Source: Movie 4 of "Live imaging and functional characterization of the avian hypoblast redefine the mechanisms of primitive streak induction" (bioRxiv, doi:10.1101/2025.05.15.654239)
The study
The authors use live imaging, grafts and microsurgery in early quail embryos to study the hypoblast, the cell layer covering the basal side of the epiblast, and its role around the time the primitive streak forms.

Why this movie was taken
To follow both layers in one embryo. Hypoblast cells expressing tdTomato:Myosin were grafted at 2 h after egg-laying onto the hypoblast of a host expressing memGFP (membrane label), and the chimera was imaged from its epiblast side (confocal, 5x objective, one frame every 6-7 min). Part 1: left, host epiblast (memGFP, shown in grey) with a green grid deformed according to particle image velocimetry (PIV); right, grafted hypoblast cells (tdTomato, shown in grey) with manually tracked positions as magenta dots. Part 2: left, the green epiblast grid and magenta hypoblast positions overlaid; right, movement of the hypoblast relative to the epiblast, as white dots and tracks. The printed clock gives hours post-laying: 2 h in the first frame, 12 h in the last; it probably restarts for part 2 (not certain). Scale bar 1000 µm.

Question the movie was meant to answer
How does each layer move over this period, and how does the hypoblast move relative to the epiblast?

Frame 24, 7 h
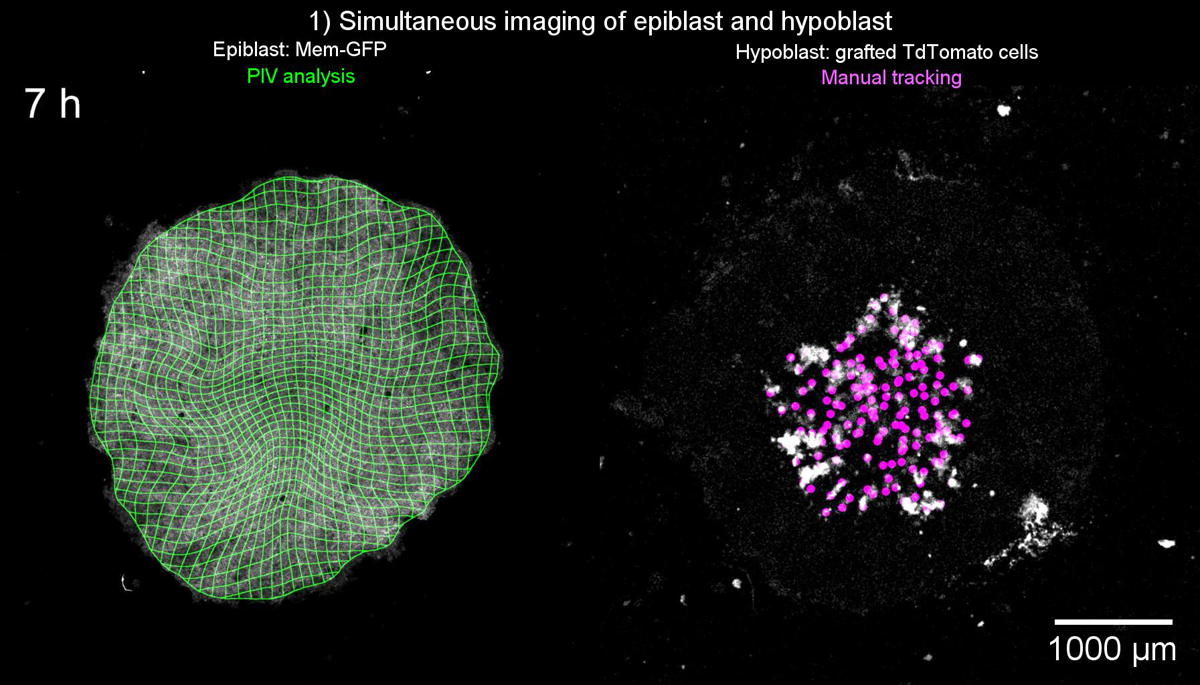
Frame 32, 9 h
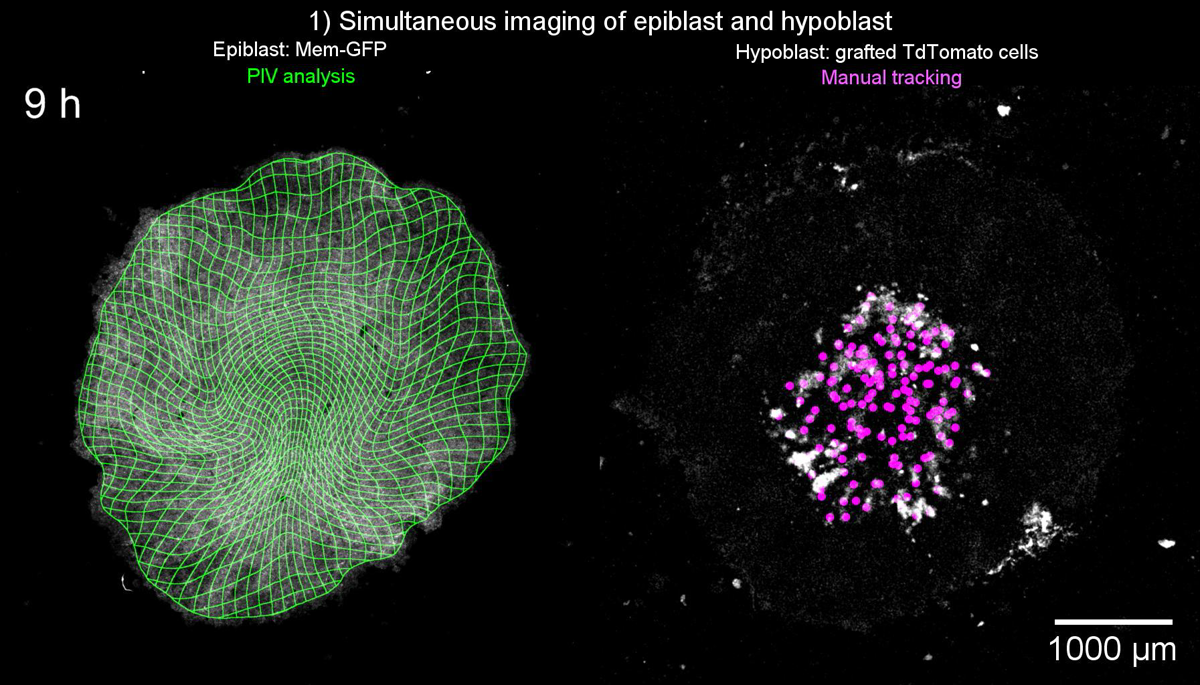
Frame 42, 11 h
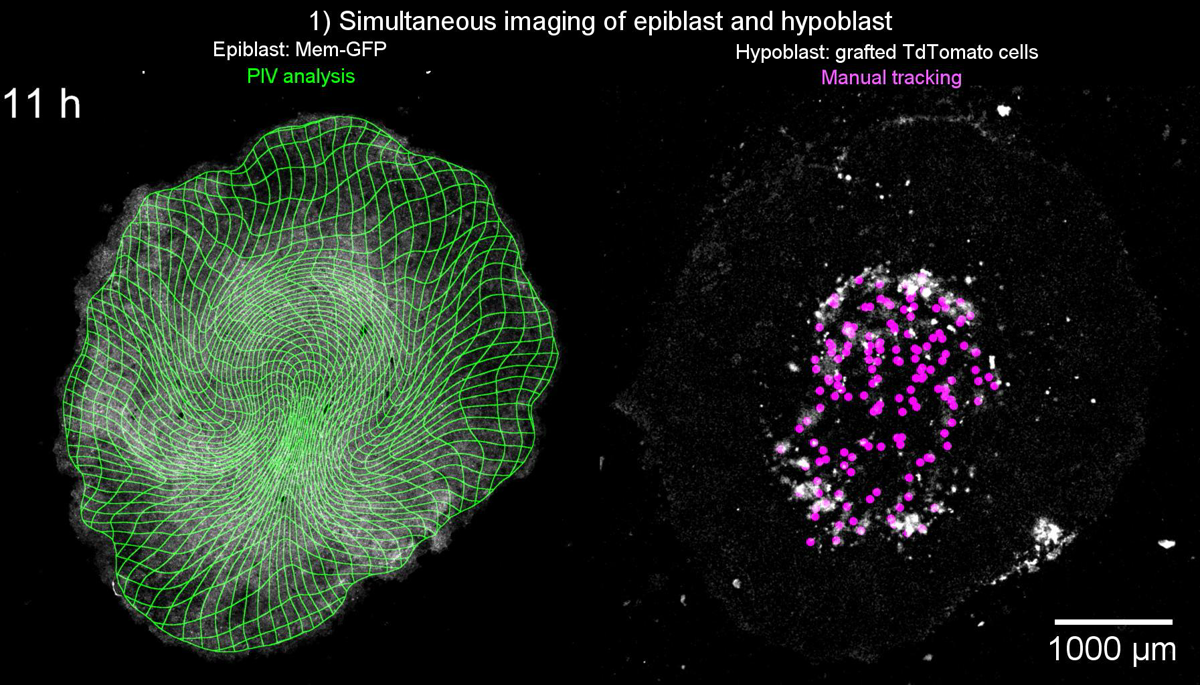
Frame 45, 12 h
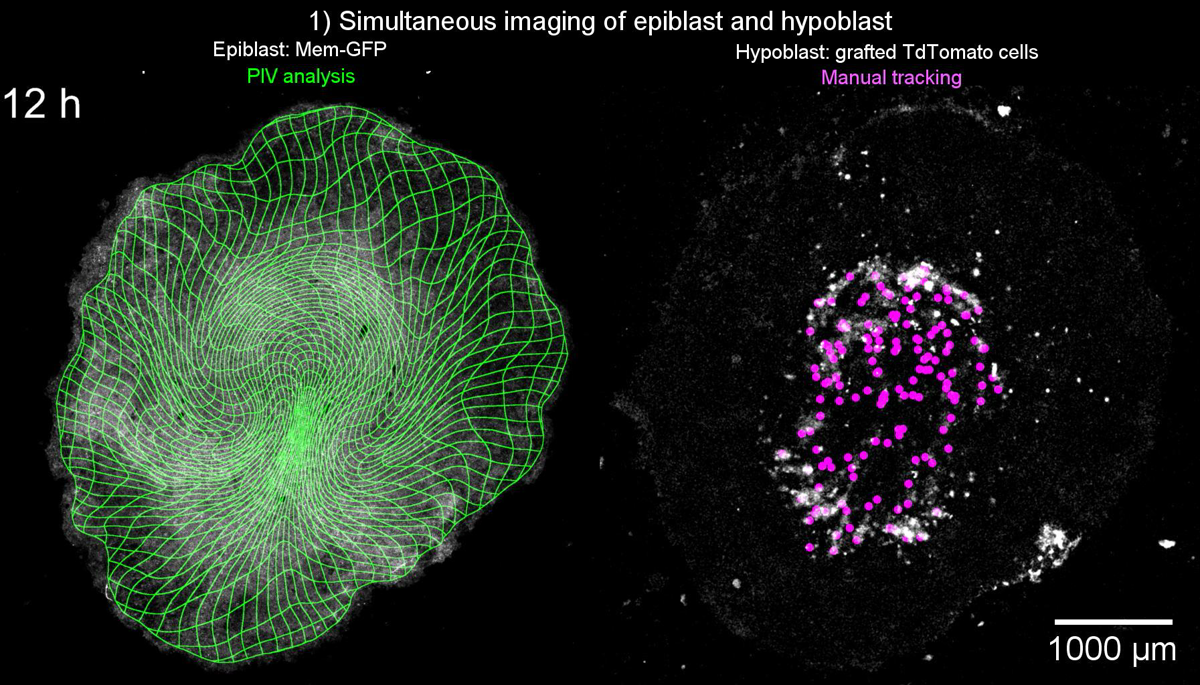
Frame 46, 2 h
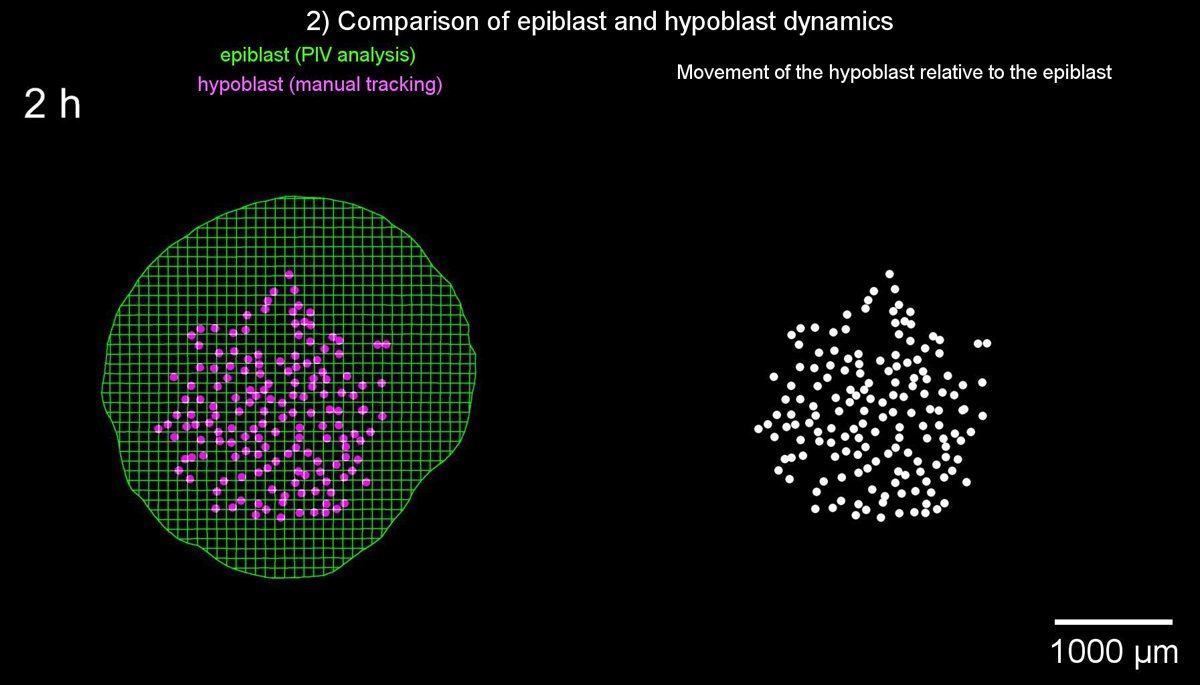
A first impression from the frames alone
The labelled hypoblast opens from within, leaving a rear group behind instead of clearing from the posterior edge. Seen: from about 9-10 h labelled and tracked cells thin out on both sides of the converging midline. By 12 h a broad anterior arc and a separate rear group flank a sparse middle zone, and the rear group moves posteriorly rather than anteriorly. Established: the classical account has the hypoblast displaced from posterior to anterior, which predicts clearing that begins at the rear. Inference: stretching along the midline by the extending epiblast, displacement by ingressing cells at the streak, or unlabelled host hypoblast filling in could each split the field. If real, the loss of hypoblast cover, and so of its Nodal and Wnt inhibitors, would start around the streak itself rather than behind it.

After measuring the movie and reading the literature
Stretched, thinned hypoblast, not a hole
In one quail embryo, labelled cells of the layer under the forming primitive streak split into a front arc and a rear group that moves backwards, but in the three movies where the whole layer is visible it still looks continuous at 12 h, and the authors already map this deformation.

The first reader saw the labelled hypoblast split into a front arc and a rear group and asked whether the streak loses its hypoblast cover from within. The decisive test, sections or a whole-layer label in this same chimera, does not exist, so what fills its sparse zone is untested.

The movement is seen, in one chimera. Grey label in the middle falls several-fold between 2 and 12 h while front and rear stay bright; dots there fall from 58 to 23 per mm2. About 22 of 24 dots ending at the rear moved posteriorly. Chosen by starting position, which is fairer, 9 of the 13 rearmost did. No drift or splice was found.

A hole is another matter. Only islands were grafted, and the largest dot-free circle equals chance, a weak test. The whole layer can be seen in three other movies, and in 0 of 3 does a gap persist at 12 h. Only Movie 2 was measured: coverage falls from 0.87 to 0.52, yet the largest unlabelled circle is 24 um in radius, whereas the same measure finds 62-75 um at real edge notches. Movie 1 and Movie 5 sham were judged by eye. In Movie 5 dark areas come and go; I take the later ones as optical, unproven.

Why the middle thins is inferred. Stretch of an intact layer dragged by the epiblast fits the filter experiment and the paper's expansion maps. Several measurements go against a simple stretch account. Expansion in my tracks is confined to the 17 rearmost starters, and the local area ratio is below 1 where most mid-zone cells began. Movie 2 thins everywhere, its lowest point lies near the graft edge, and fading could contribute. A nuclear count showed no density change, though it was unreliable. Inflow of unlabelled posterior host hypoblast is a close alternative.

The inferred loss of cover and inhibitors is not supported. In hypoblast view at 12 h the mid zone is NODAL-high and FOXA2-low, and the authors backtrack it to the transition region in 4 of 4 embryos. They attribute the low inhibitor expression to regulation.

That the hypoblast is not simply displaced forwards, as older accounts hold, is the source paper's main claim; its Fig 2B shows this chimera with its two groups and Supp Fig 3 the tracks. The finding is therefore already in the paper. Whether the thinned layer breaks after 12 h remains unknown.

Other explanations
(1) Unlabelled host hypoblast fills the middle: about 60% as a contributor, about 35% as the main cause. FOR: islands were grafted; in Fig 1D' and Supp Fig 5 (4 of 4 embryos) transition-zone and posterior hypoblast form this central region by 12 h. AGAINST as sole cause: tracked cells themselves separate front from rear. Untested: host cells not visible.
(2) Chance and sparse labelling: about 25% contributory. FOR: dot-free circle equals chance. AGAINST: abundant grey label at mid level at 2 h is later lost.
(3) Optical loss below the thick streak, or bleaching: about 20% contributory to the grey signal; would not move tracked cells apart. Untested.
(4) Ingressing mesendoderm opens the layer by 12 h: about 5-10%. AGAINST: no lasting gap in 3 of 3 whole-layer movies. Untested by section.
(5) Movie 5 sham, frames 7-10 and 20-24: dark areas within the sheet, which on their face speak against continuity. At frames 20-24 the band has straight edges, shifts from left to right and is filled by frame 26; I infer a focus or optical artefact, not proven.

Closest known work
Nearest: the source preprint (10.1101/2025.05.15.654239, opened): same chimera, same flows, same stage; it plots the front/rear separation and area expansion and argues for continuity. Nothing substantial is left as new beyond the unremarked two-group look of the mosaic. PMC7058932 (opened at passages): endoblast starts to displace the hypoblast at EGK XIII-XIV and hypoblast genes become absent posteriorly; same question, posterior-edge displacement instead. PMC7511600 (opened at passages): review giving the same displacement and the CER1-release proposal; differs likewise. PMC11087055 (abstract only): counter-rotating epiblast flow; no hypoblast result in the abstract. PMC1852305 (abstract only): chick hypoblast transfection; not this observation.

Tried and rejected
Peak-counting of nuclei in Movie 2 gave a constant density of about 1300 per mm2 at all times. Taken at face value this speaks against thinning; I discarded it because it was limited by noise peaks and missed thinning visible by eye, and used thresholded coverage, which is itself sensitive to fading. Movie 5 density maps are confounded by the drawn grid and by transient dark bands. One script failed part-way and its dot statistics were rerun. Part 1 dot counts are unreliable over white signal, so part 2 was used for tracks; single links in dense areas may swap. Not run: midline-only coverage in Movie 2 at several thresholds.

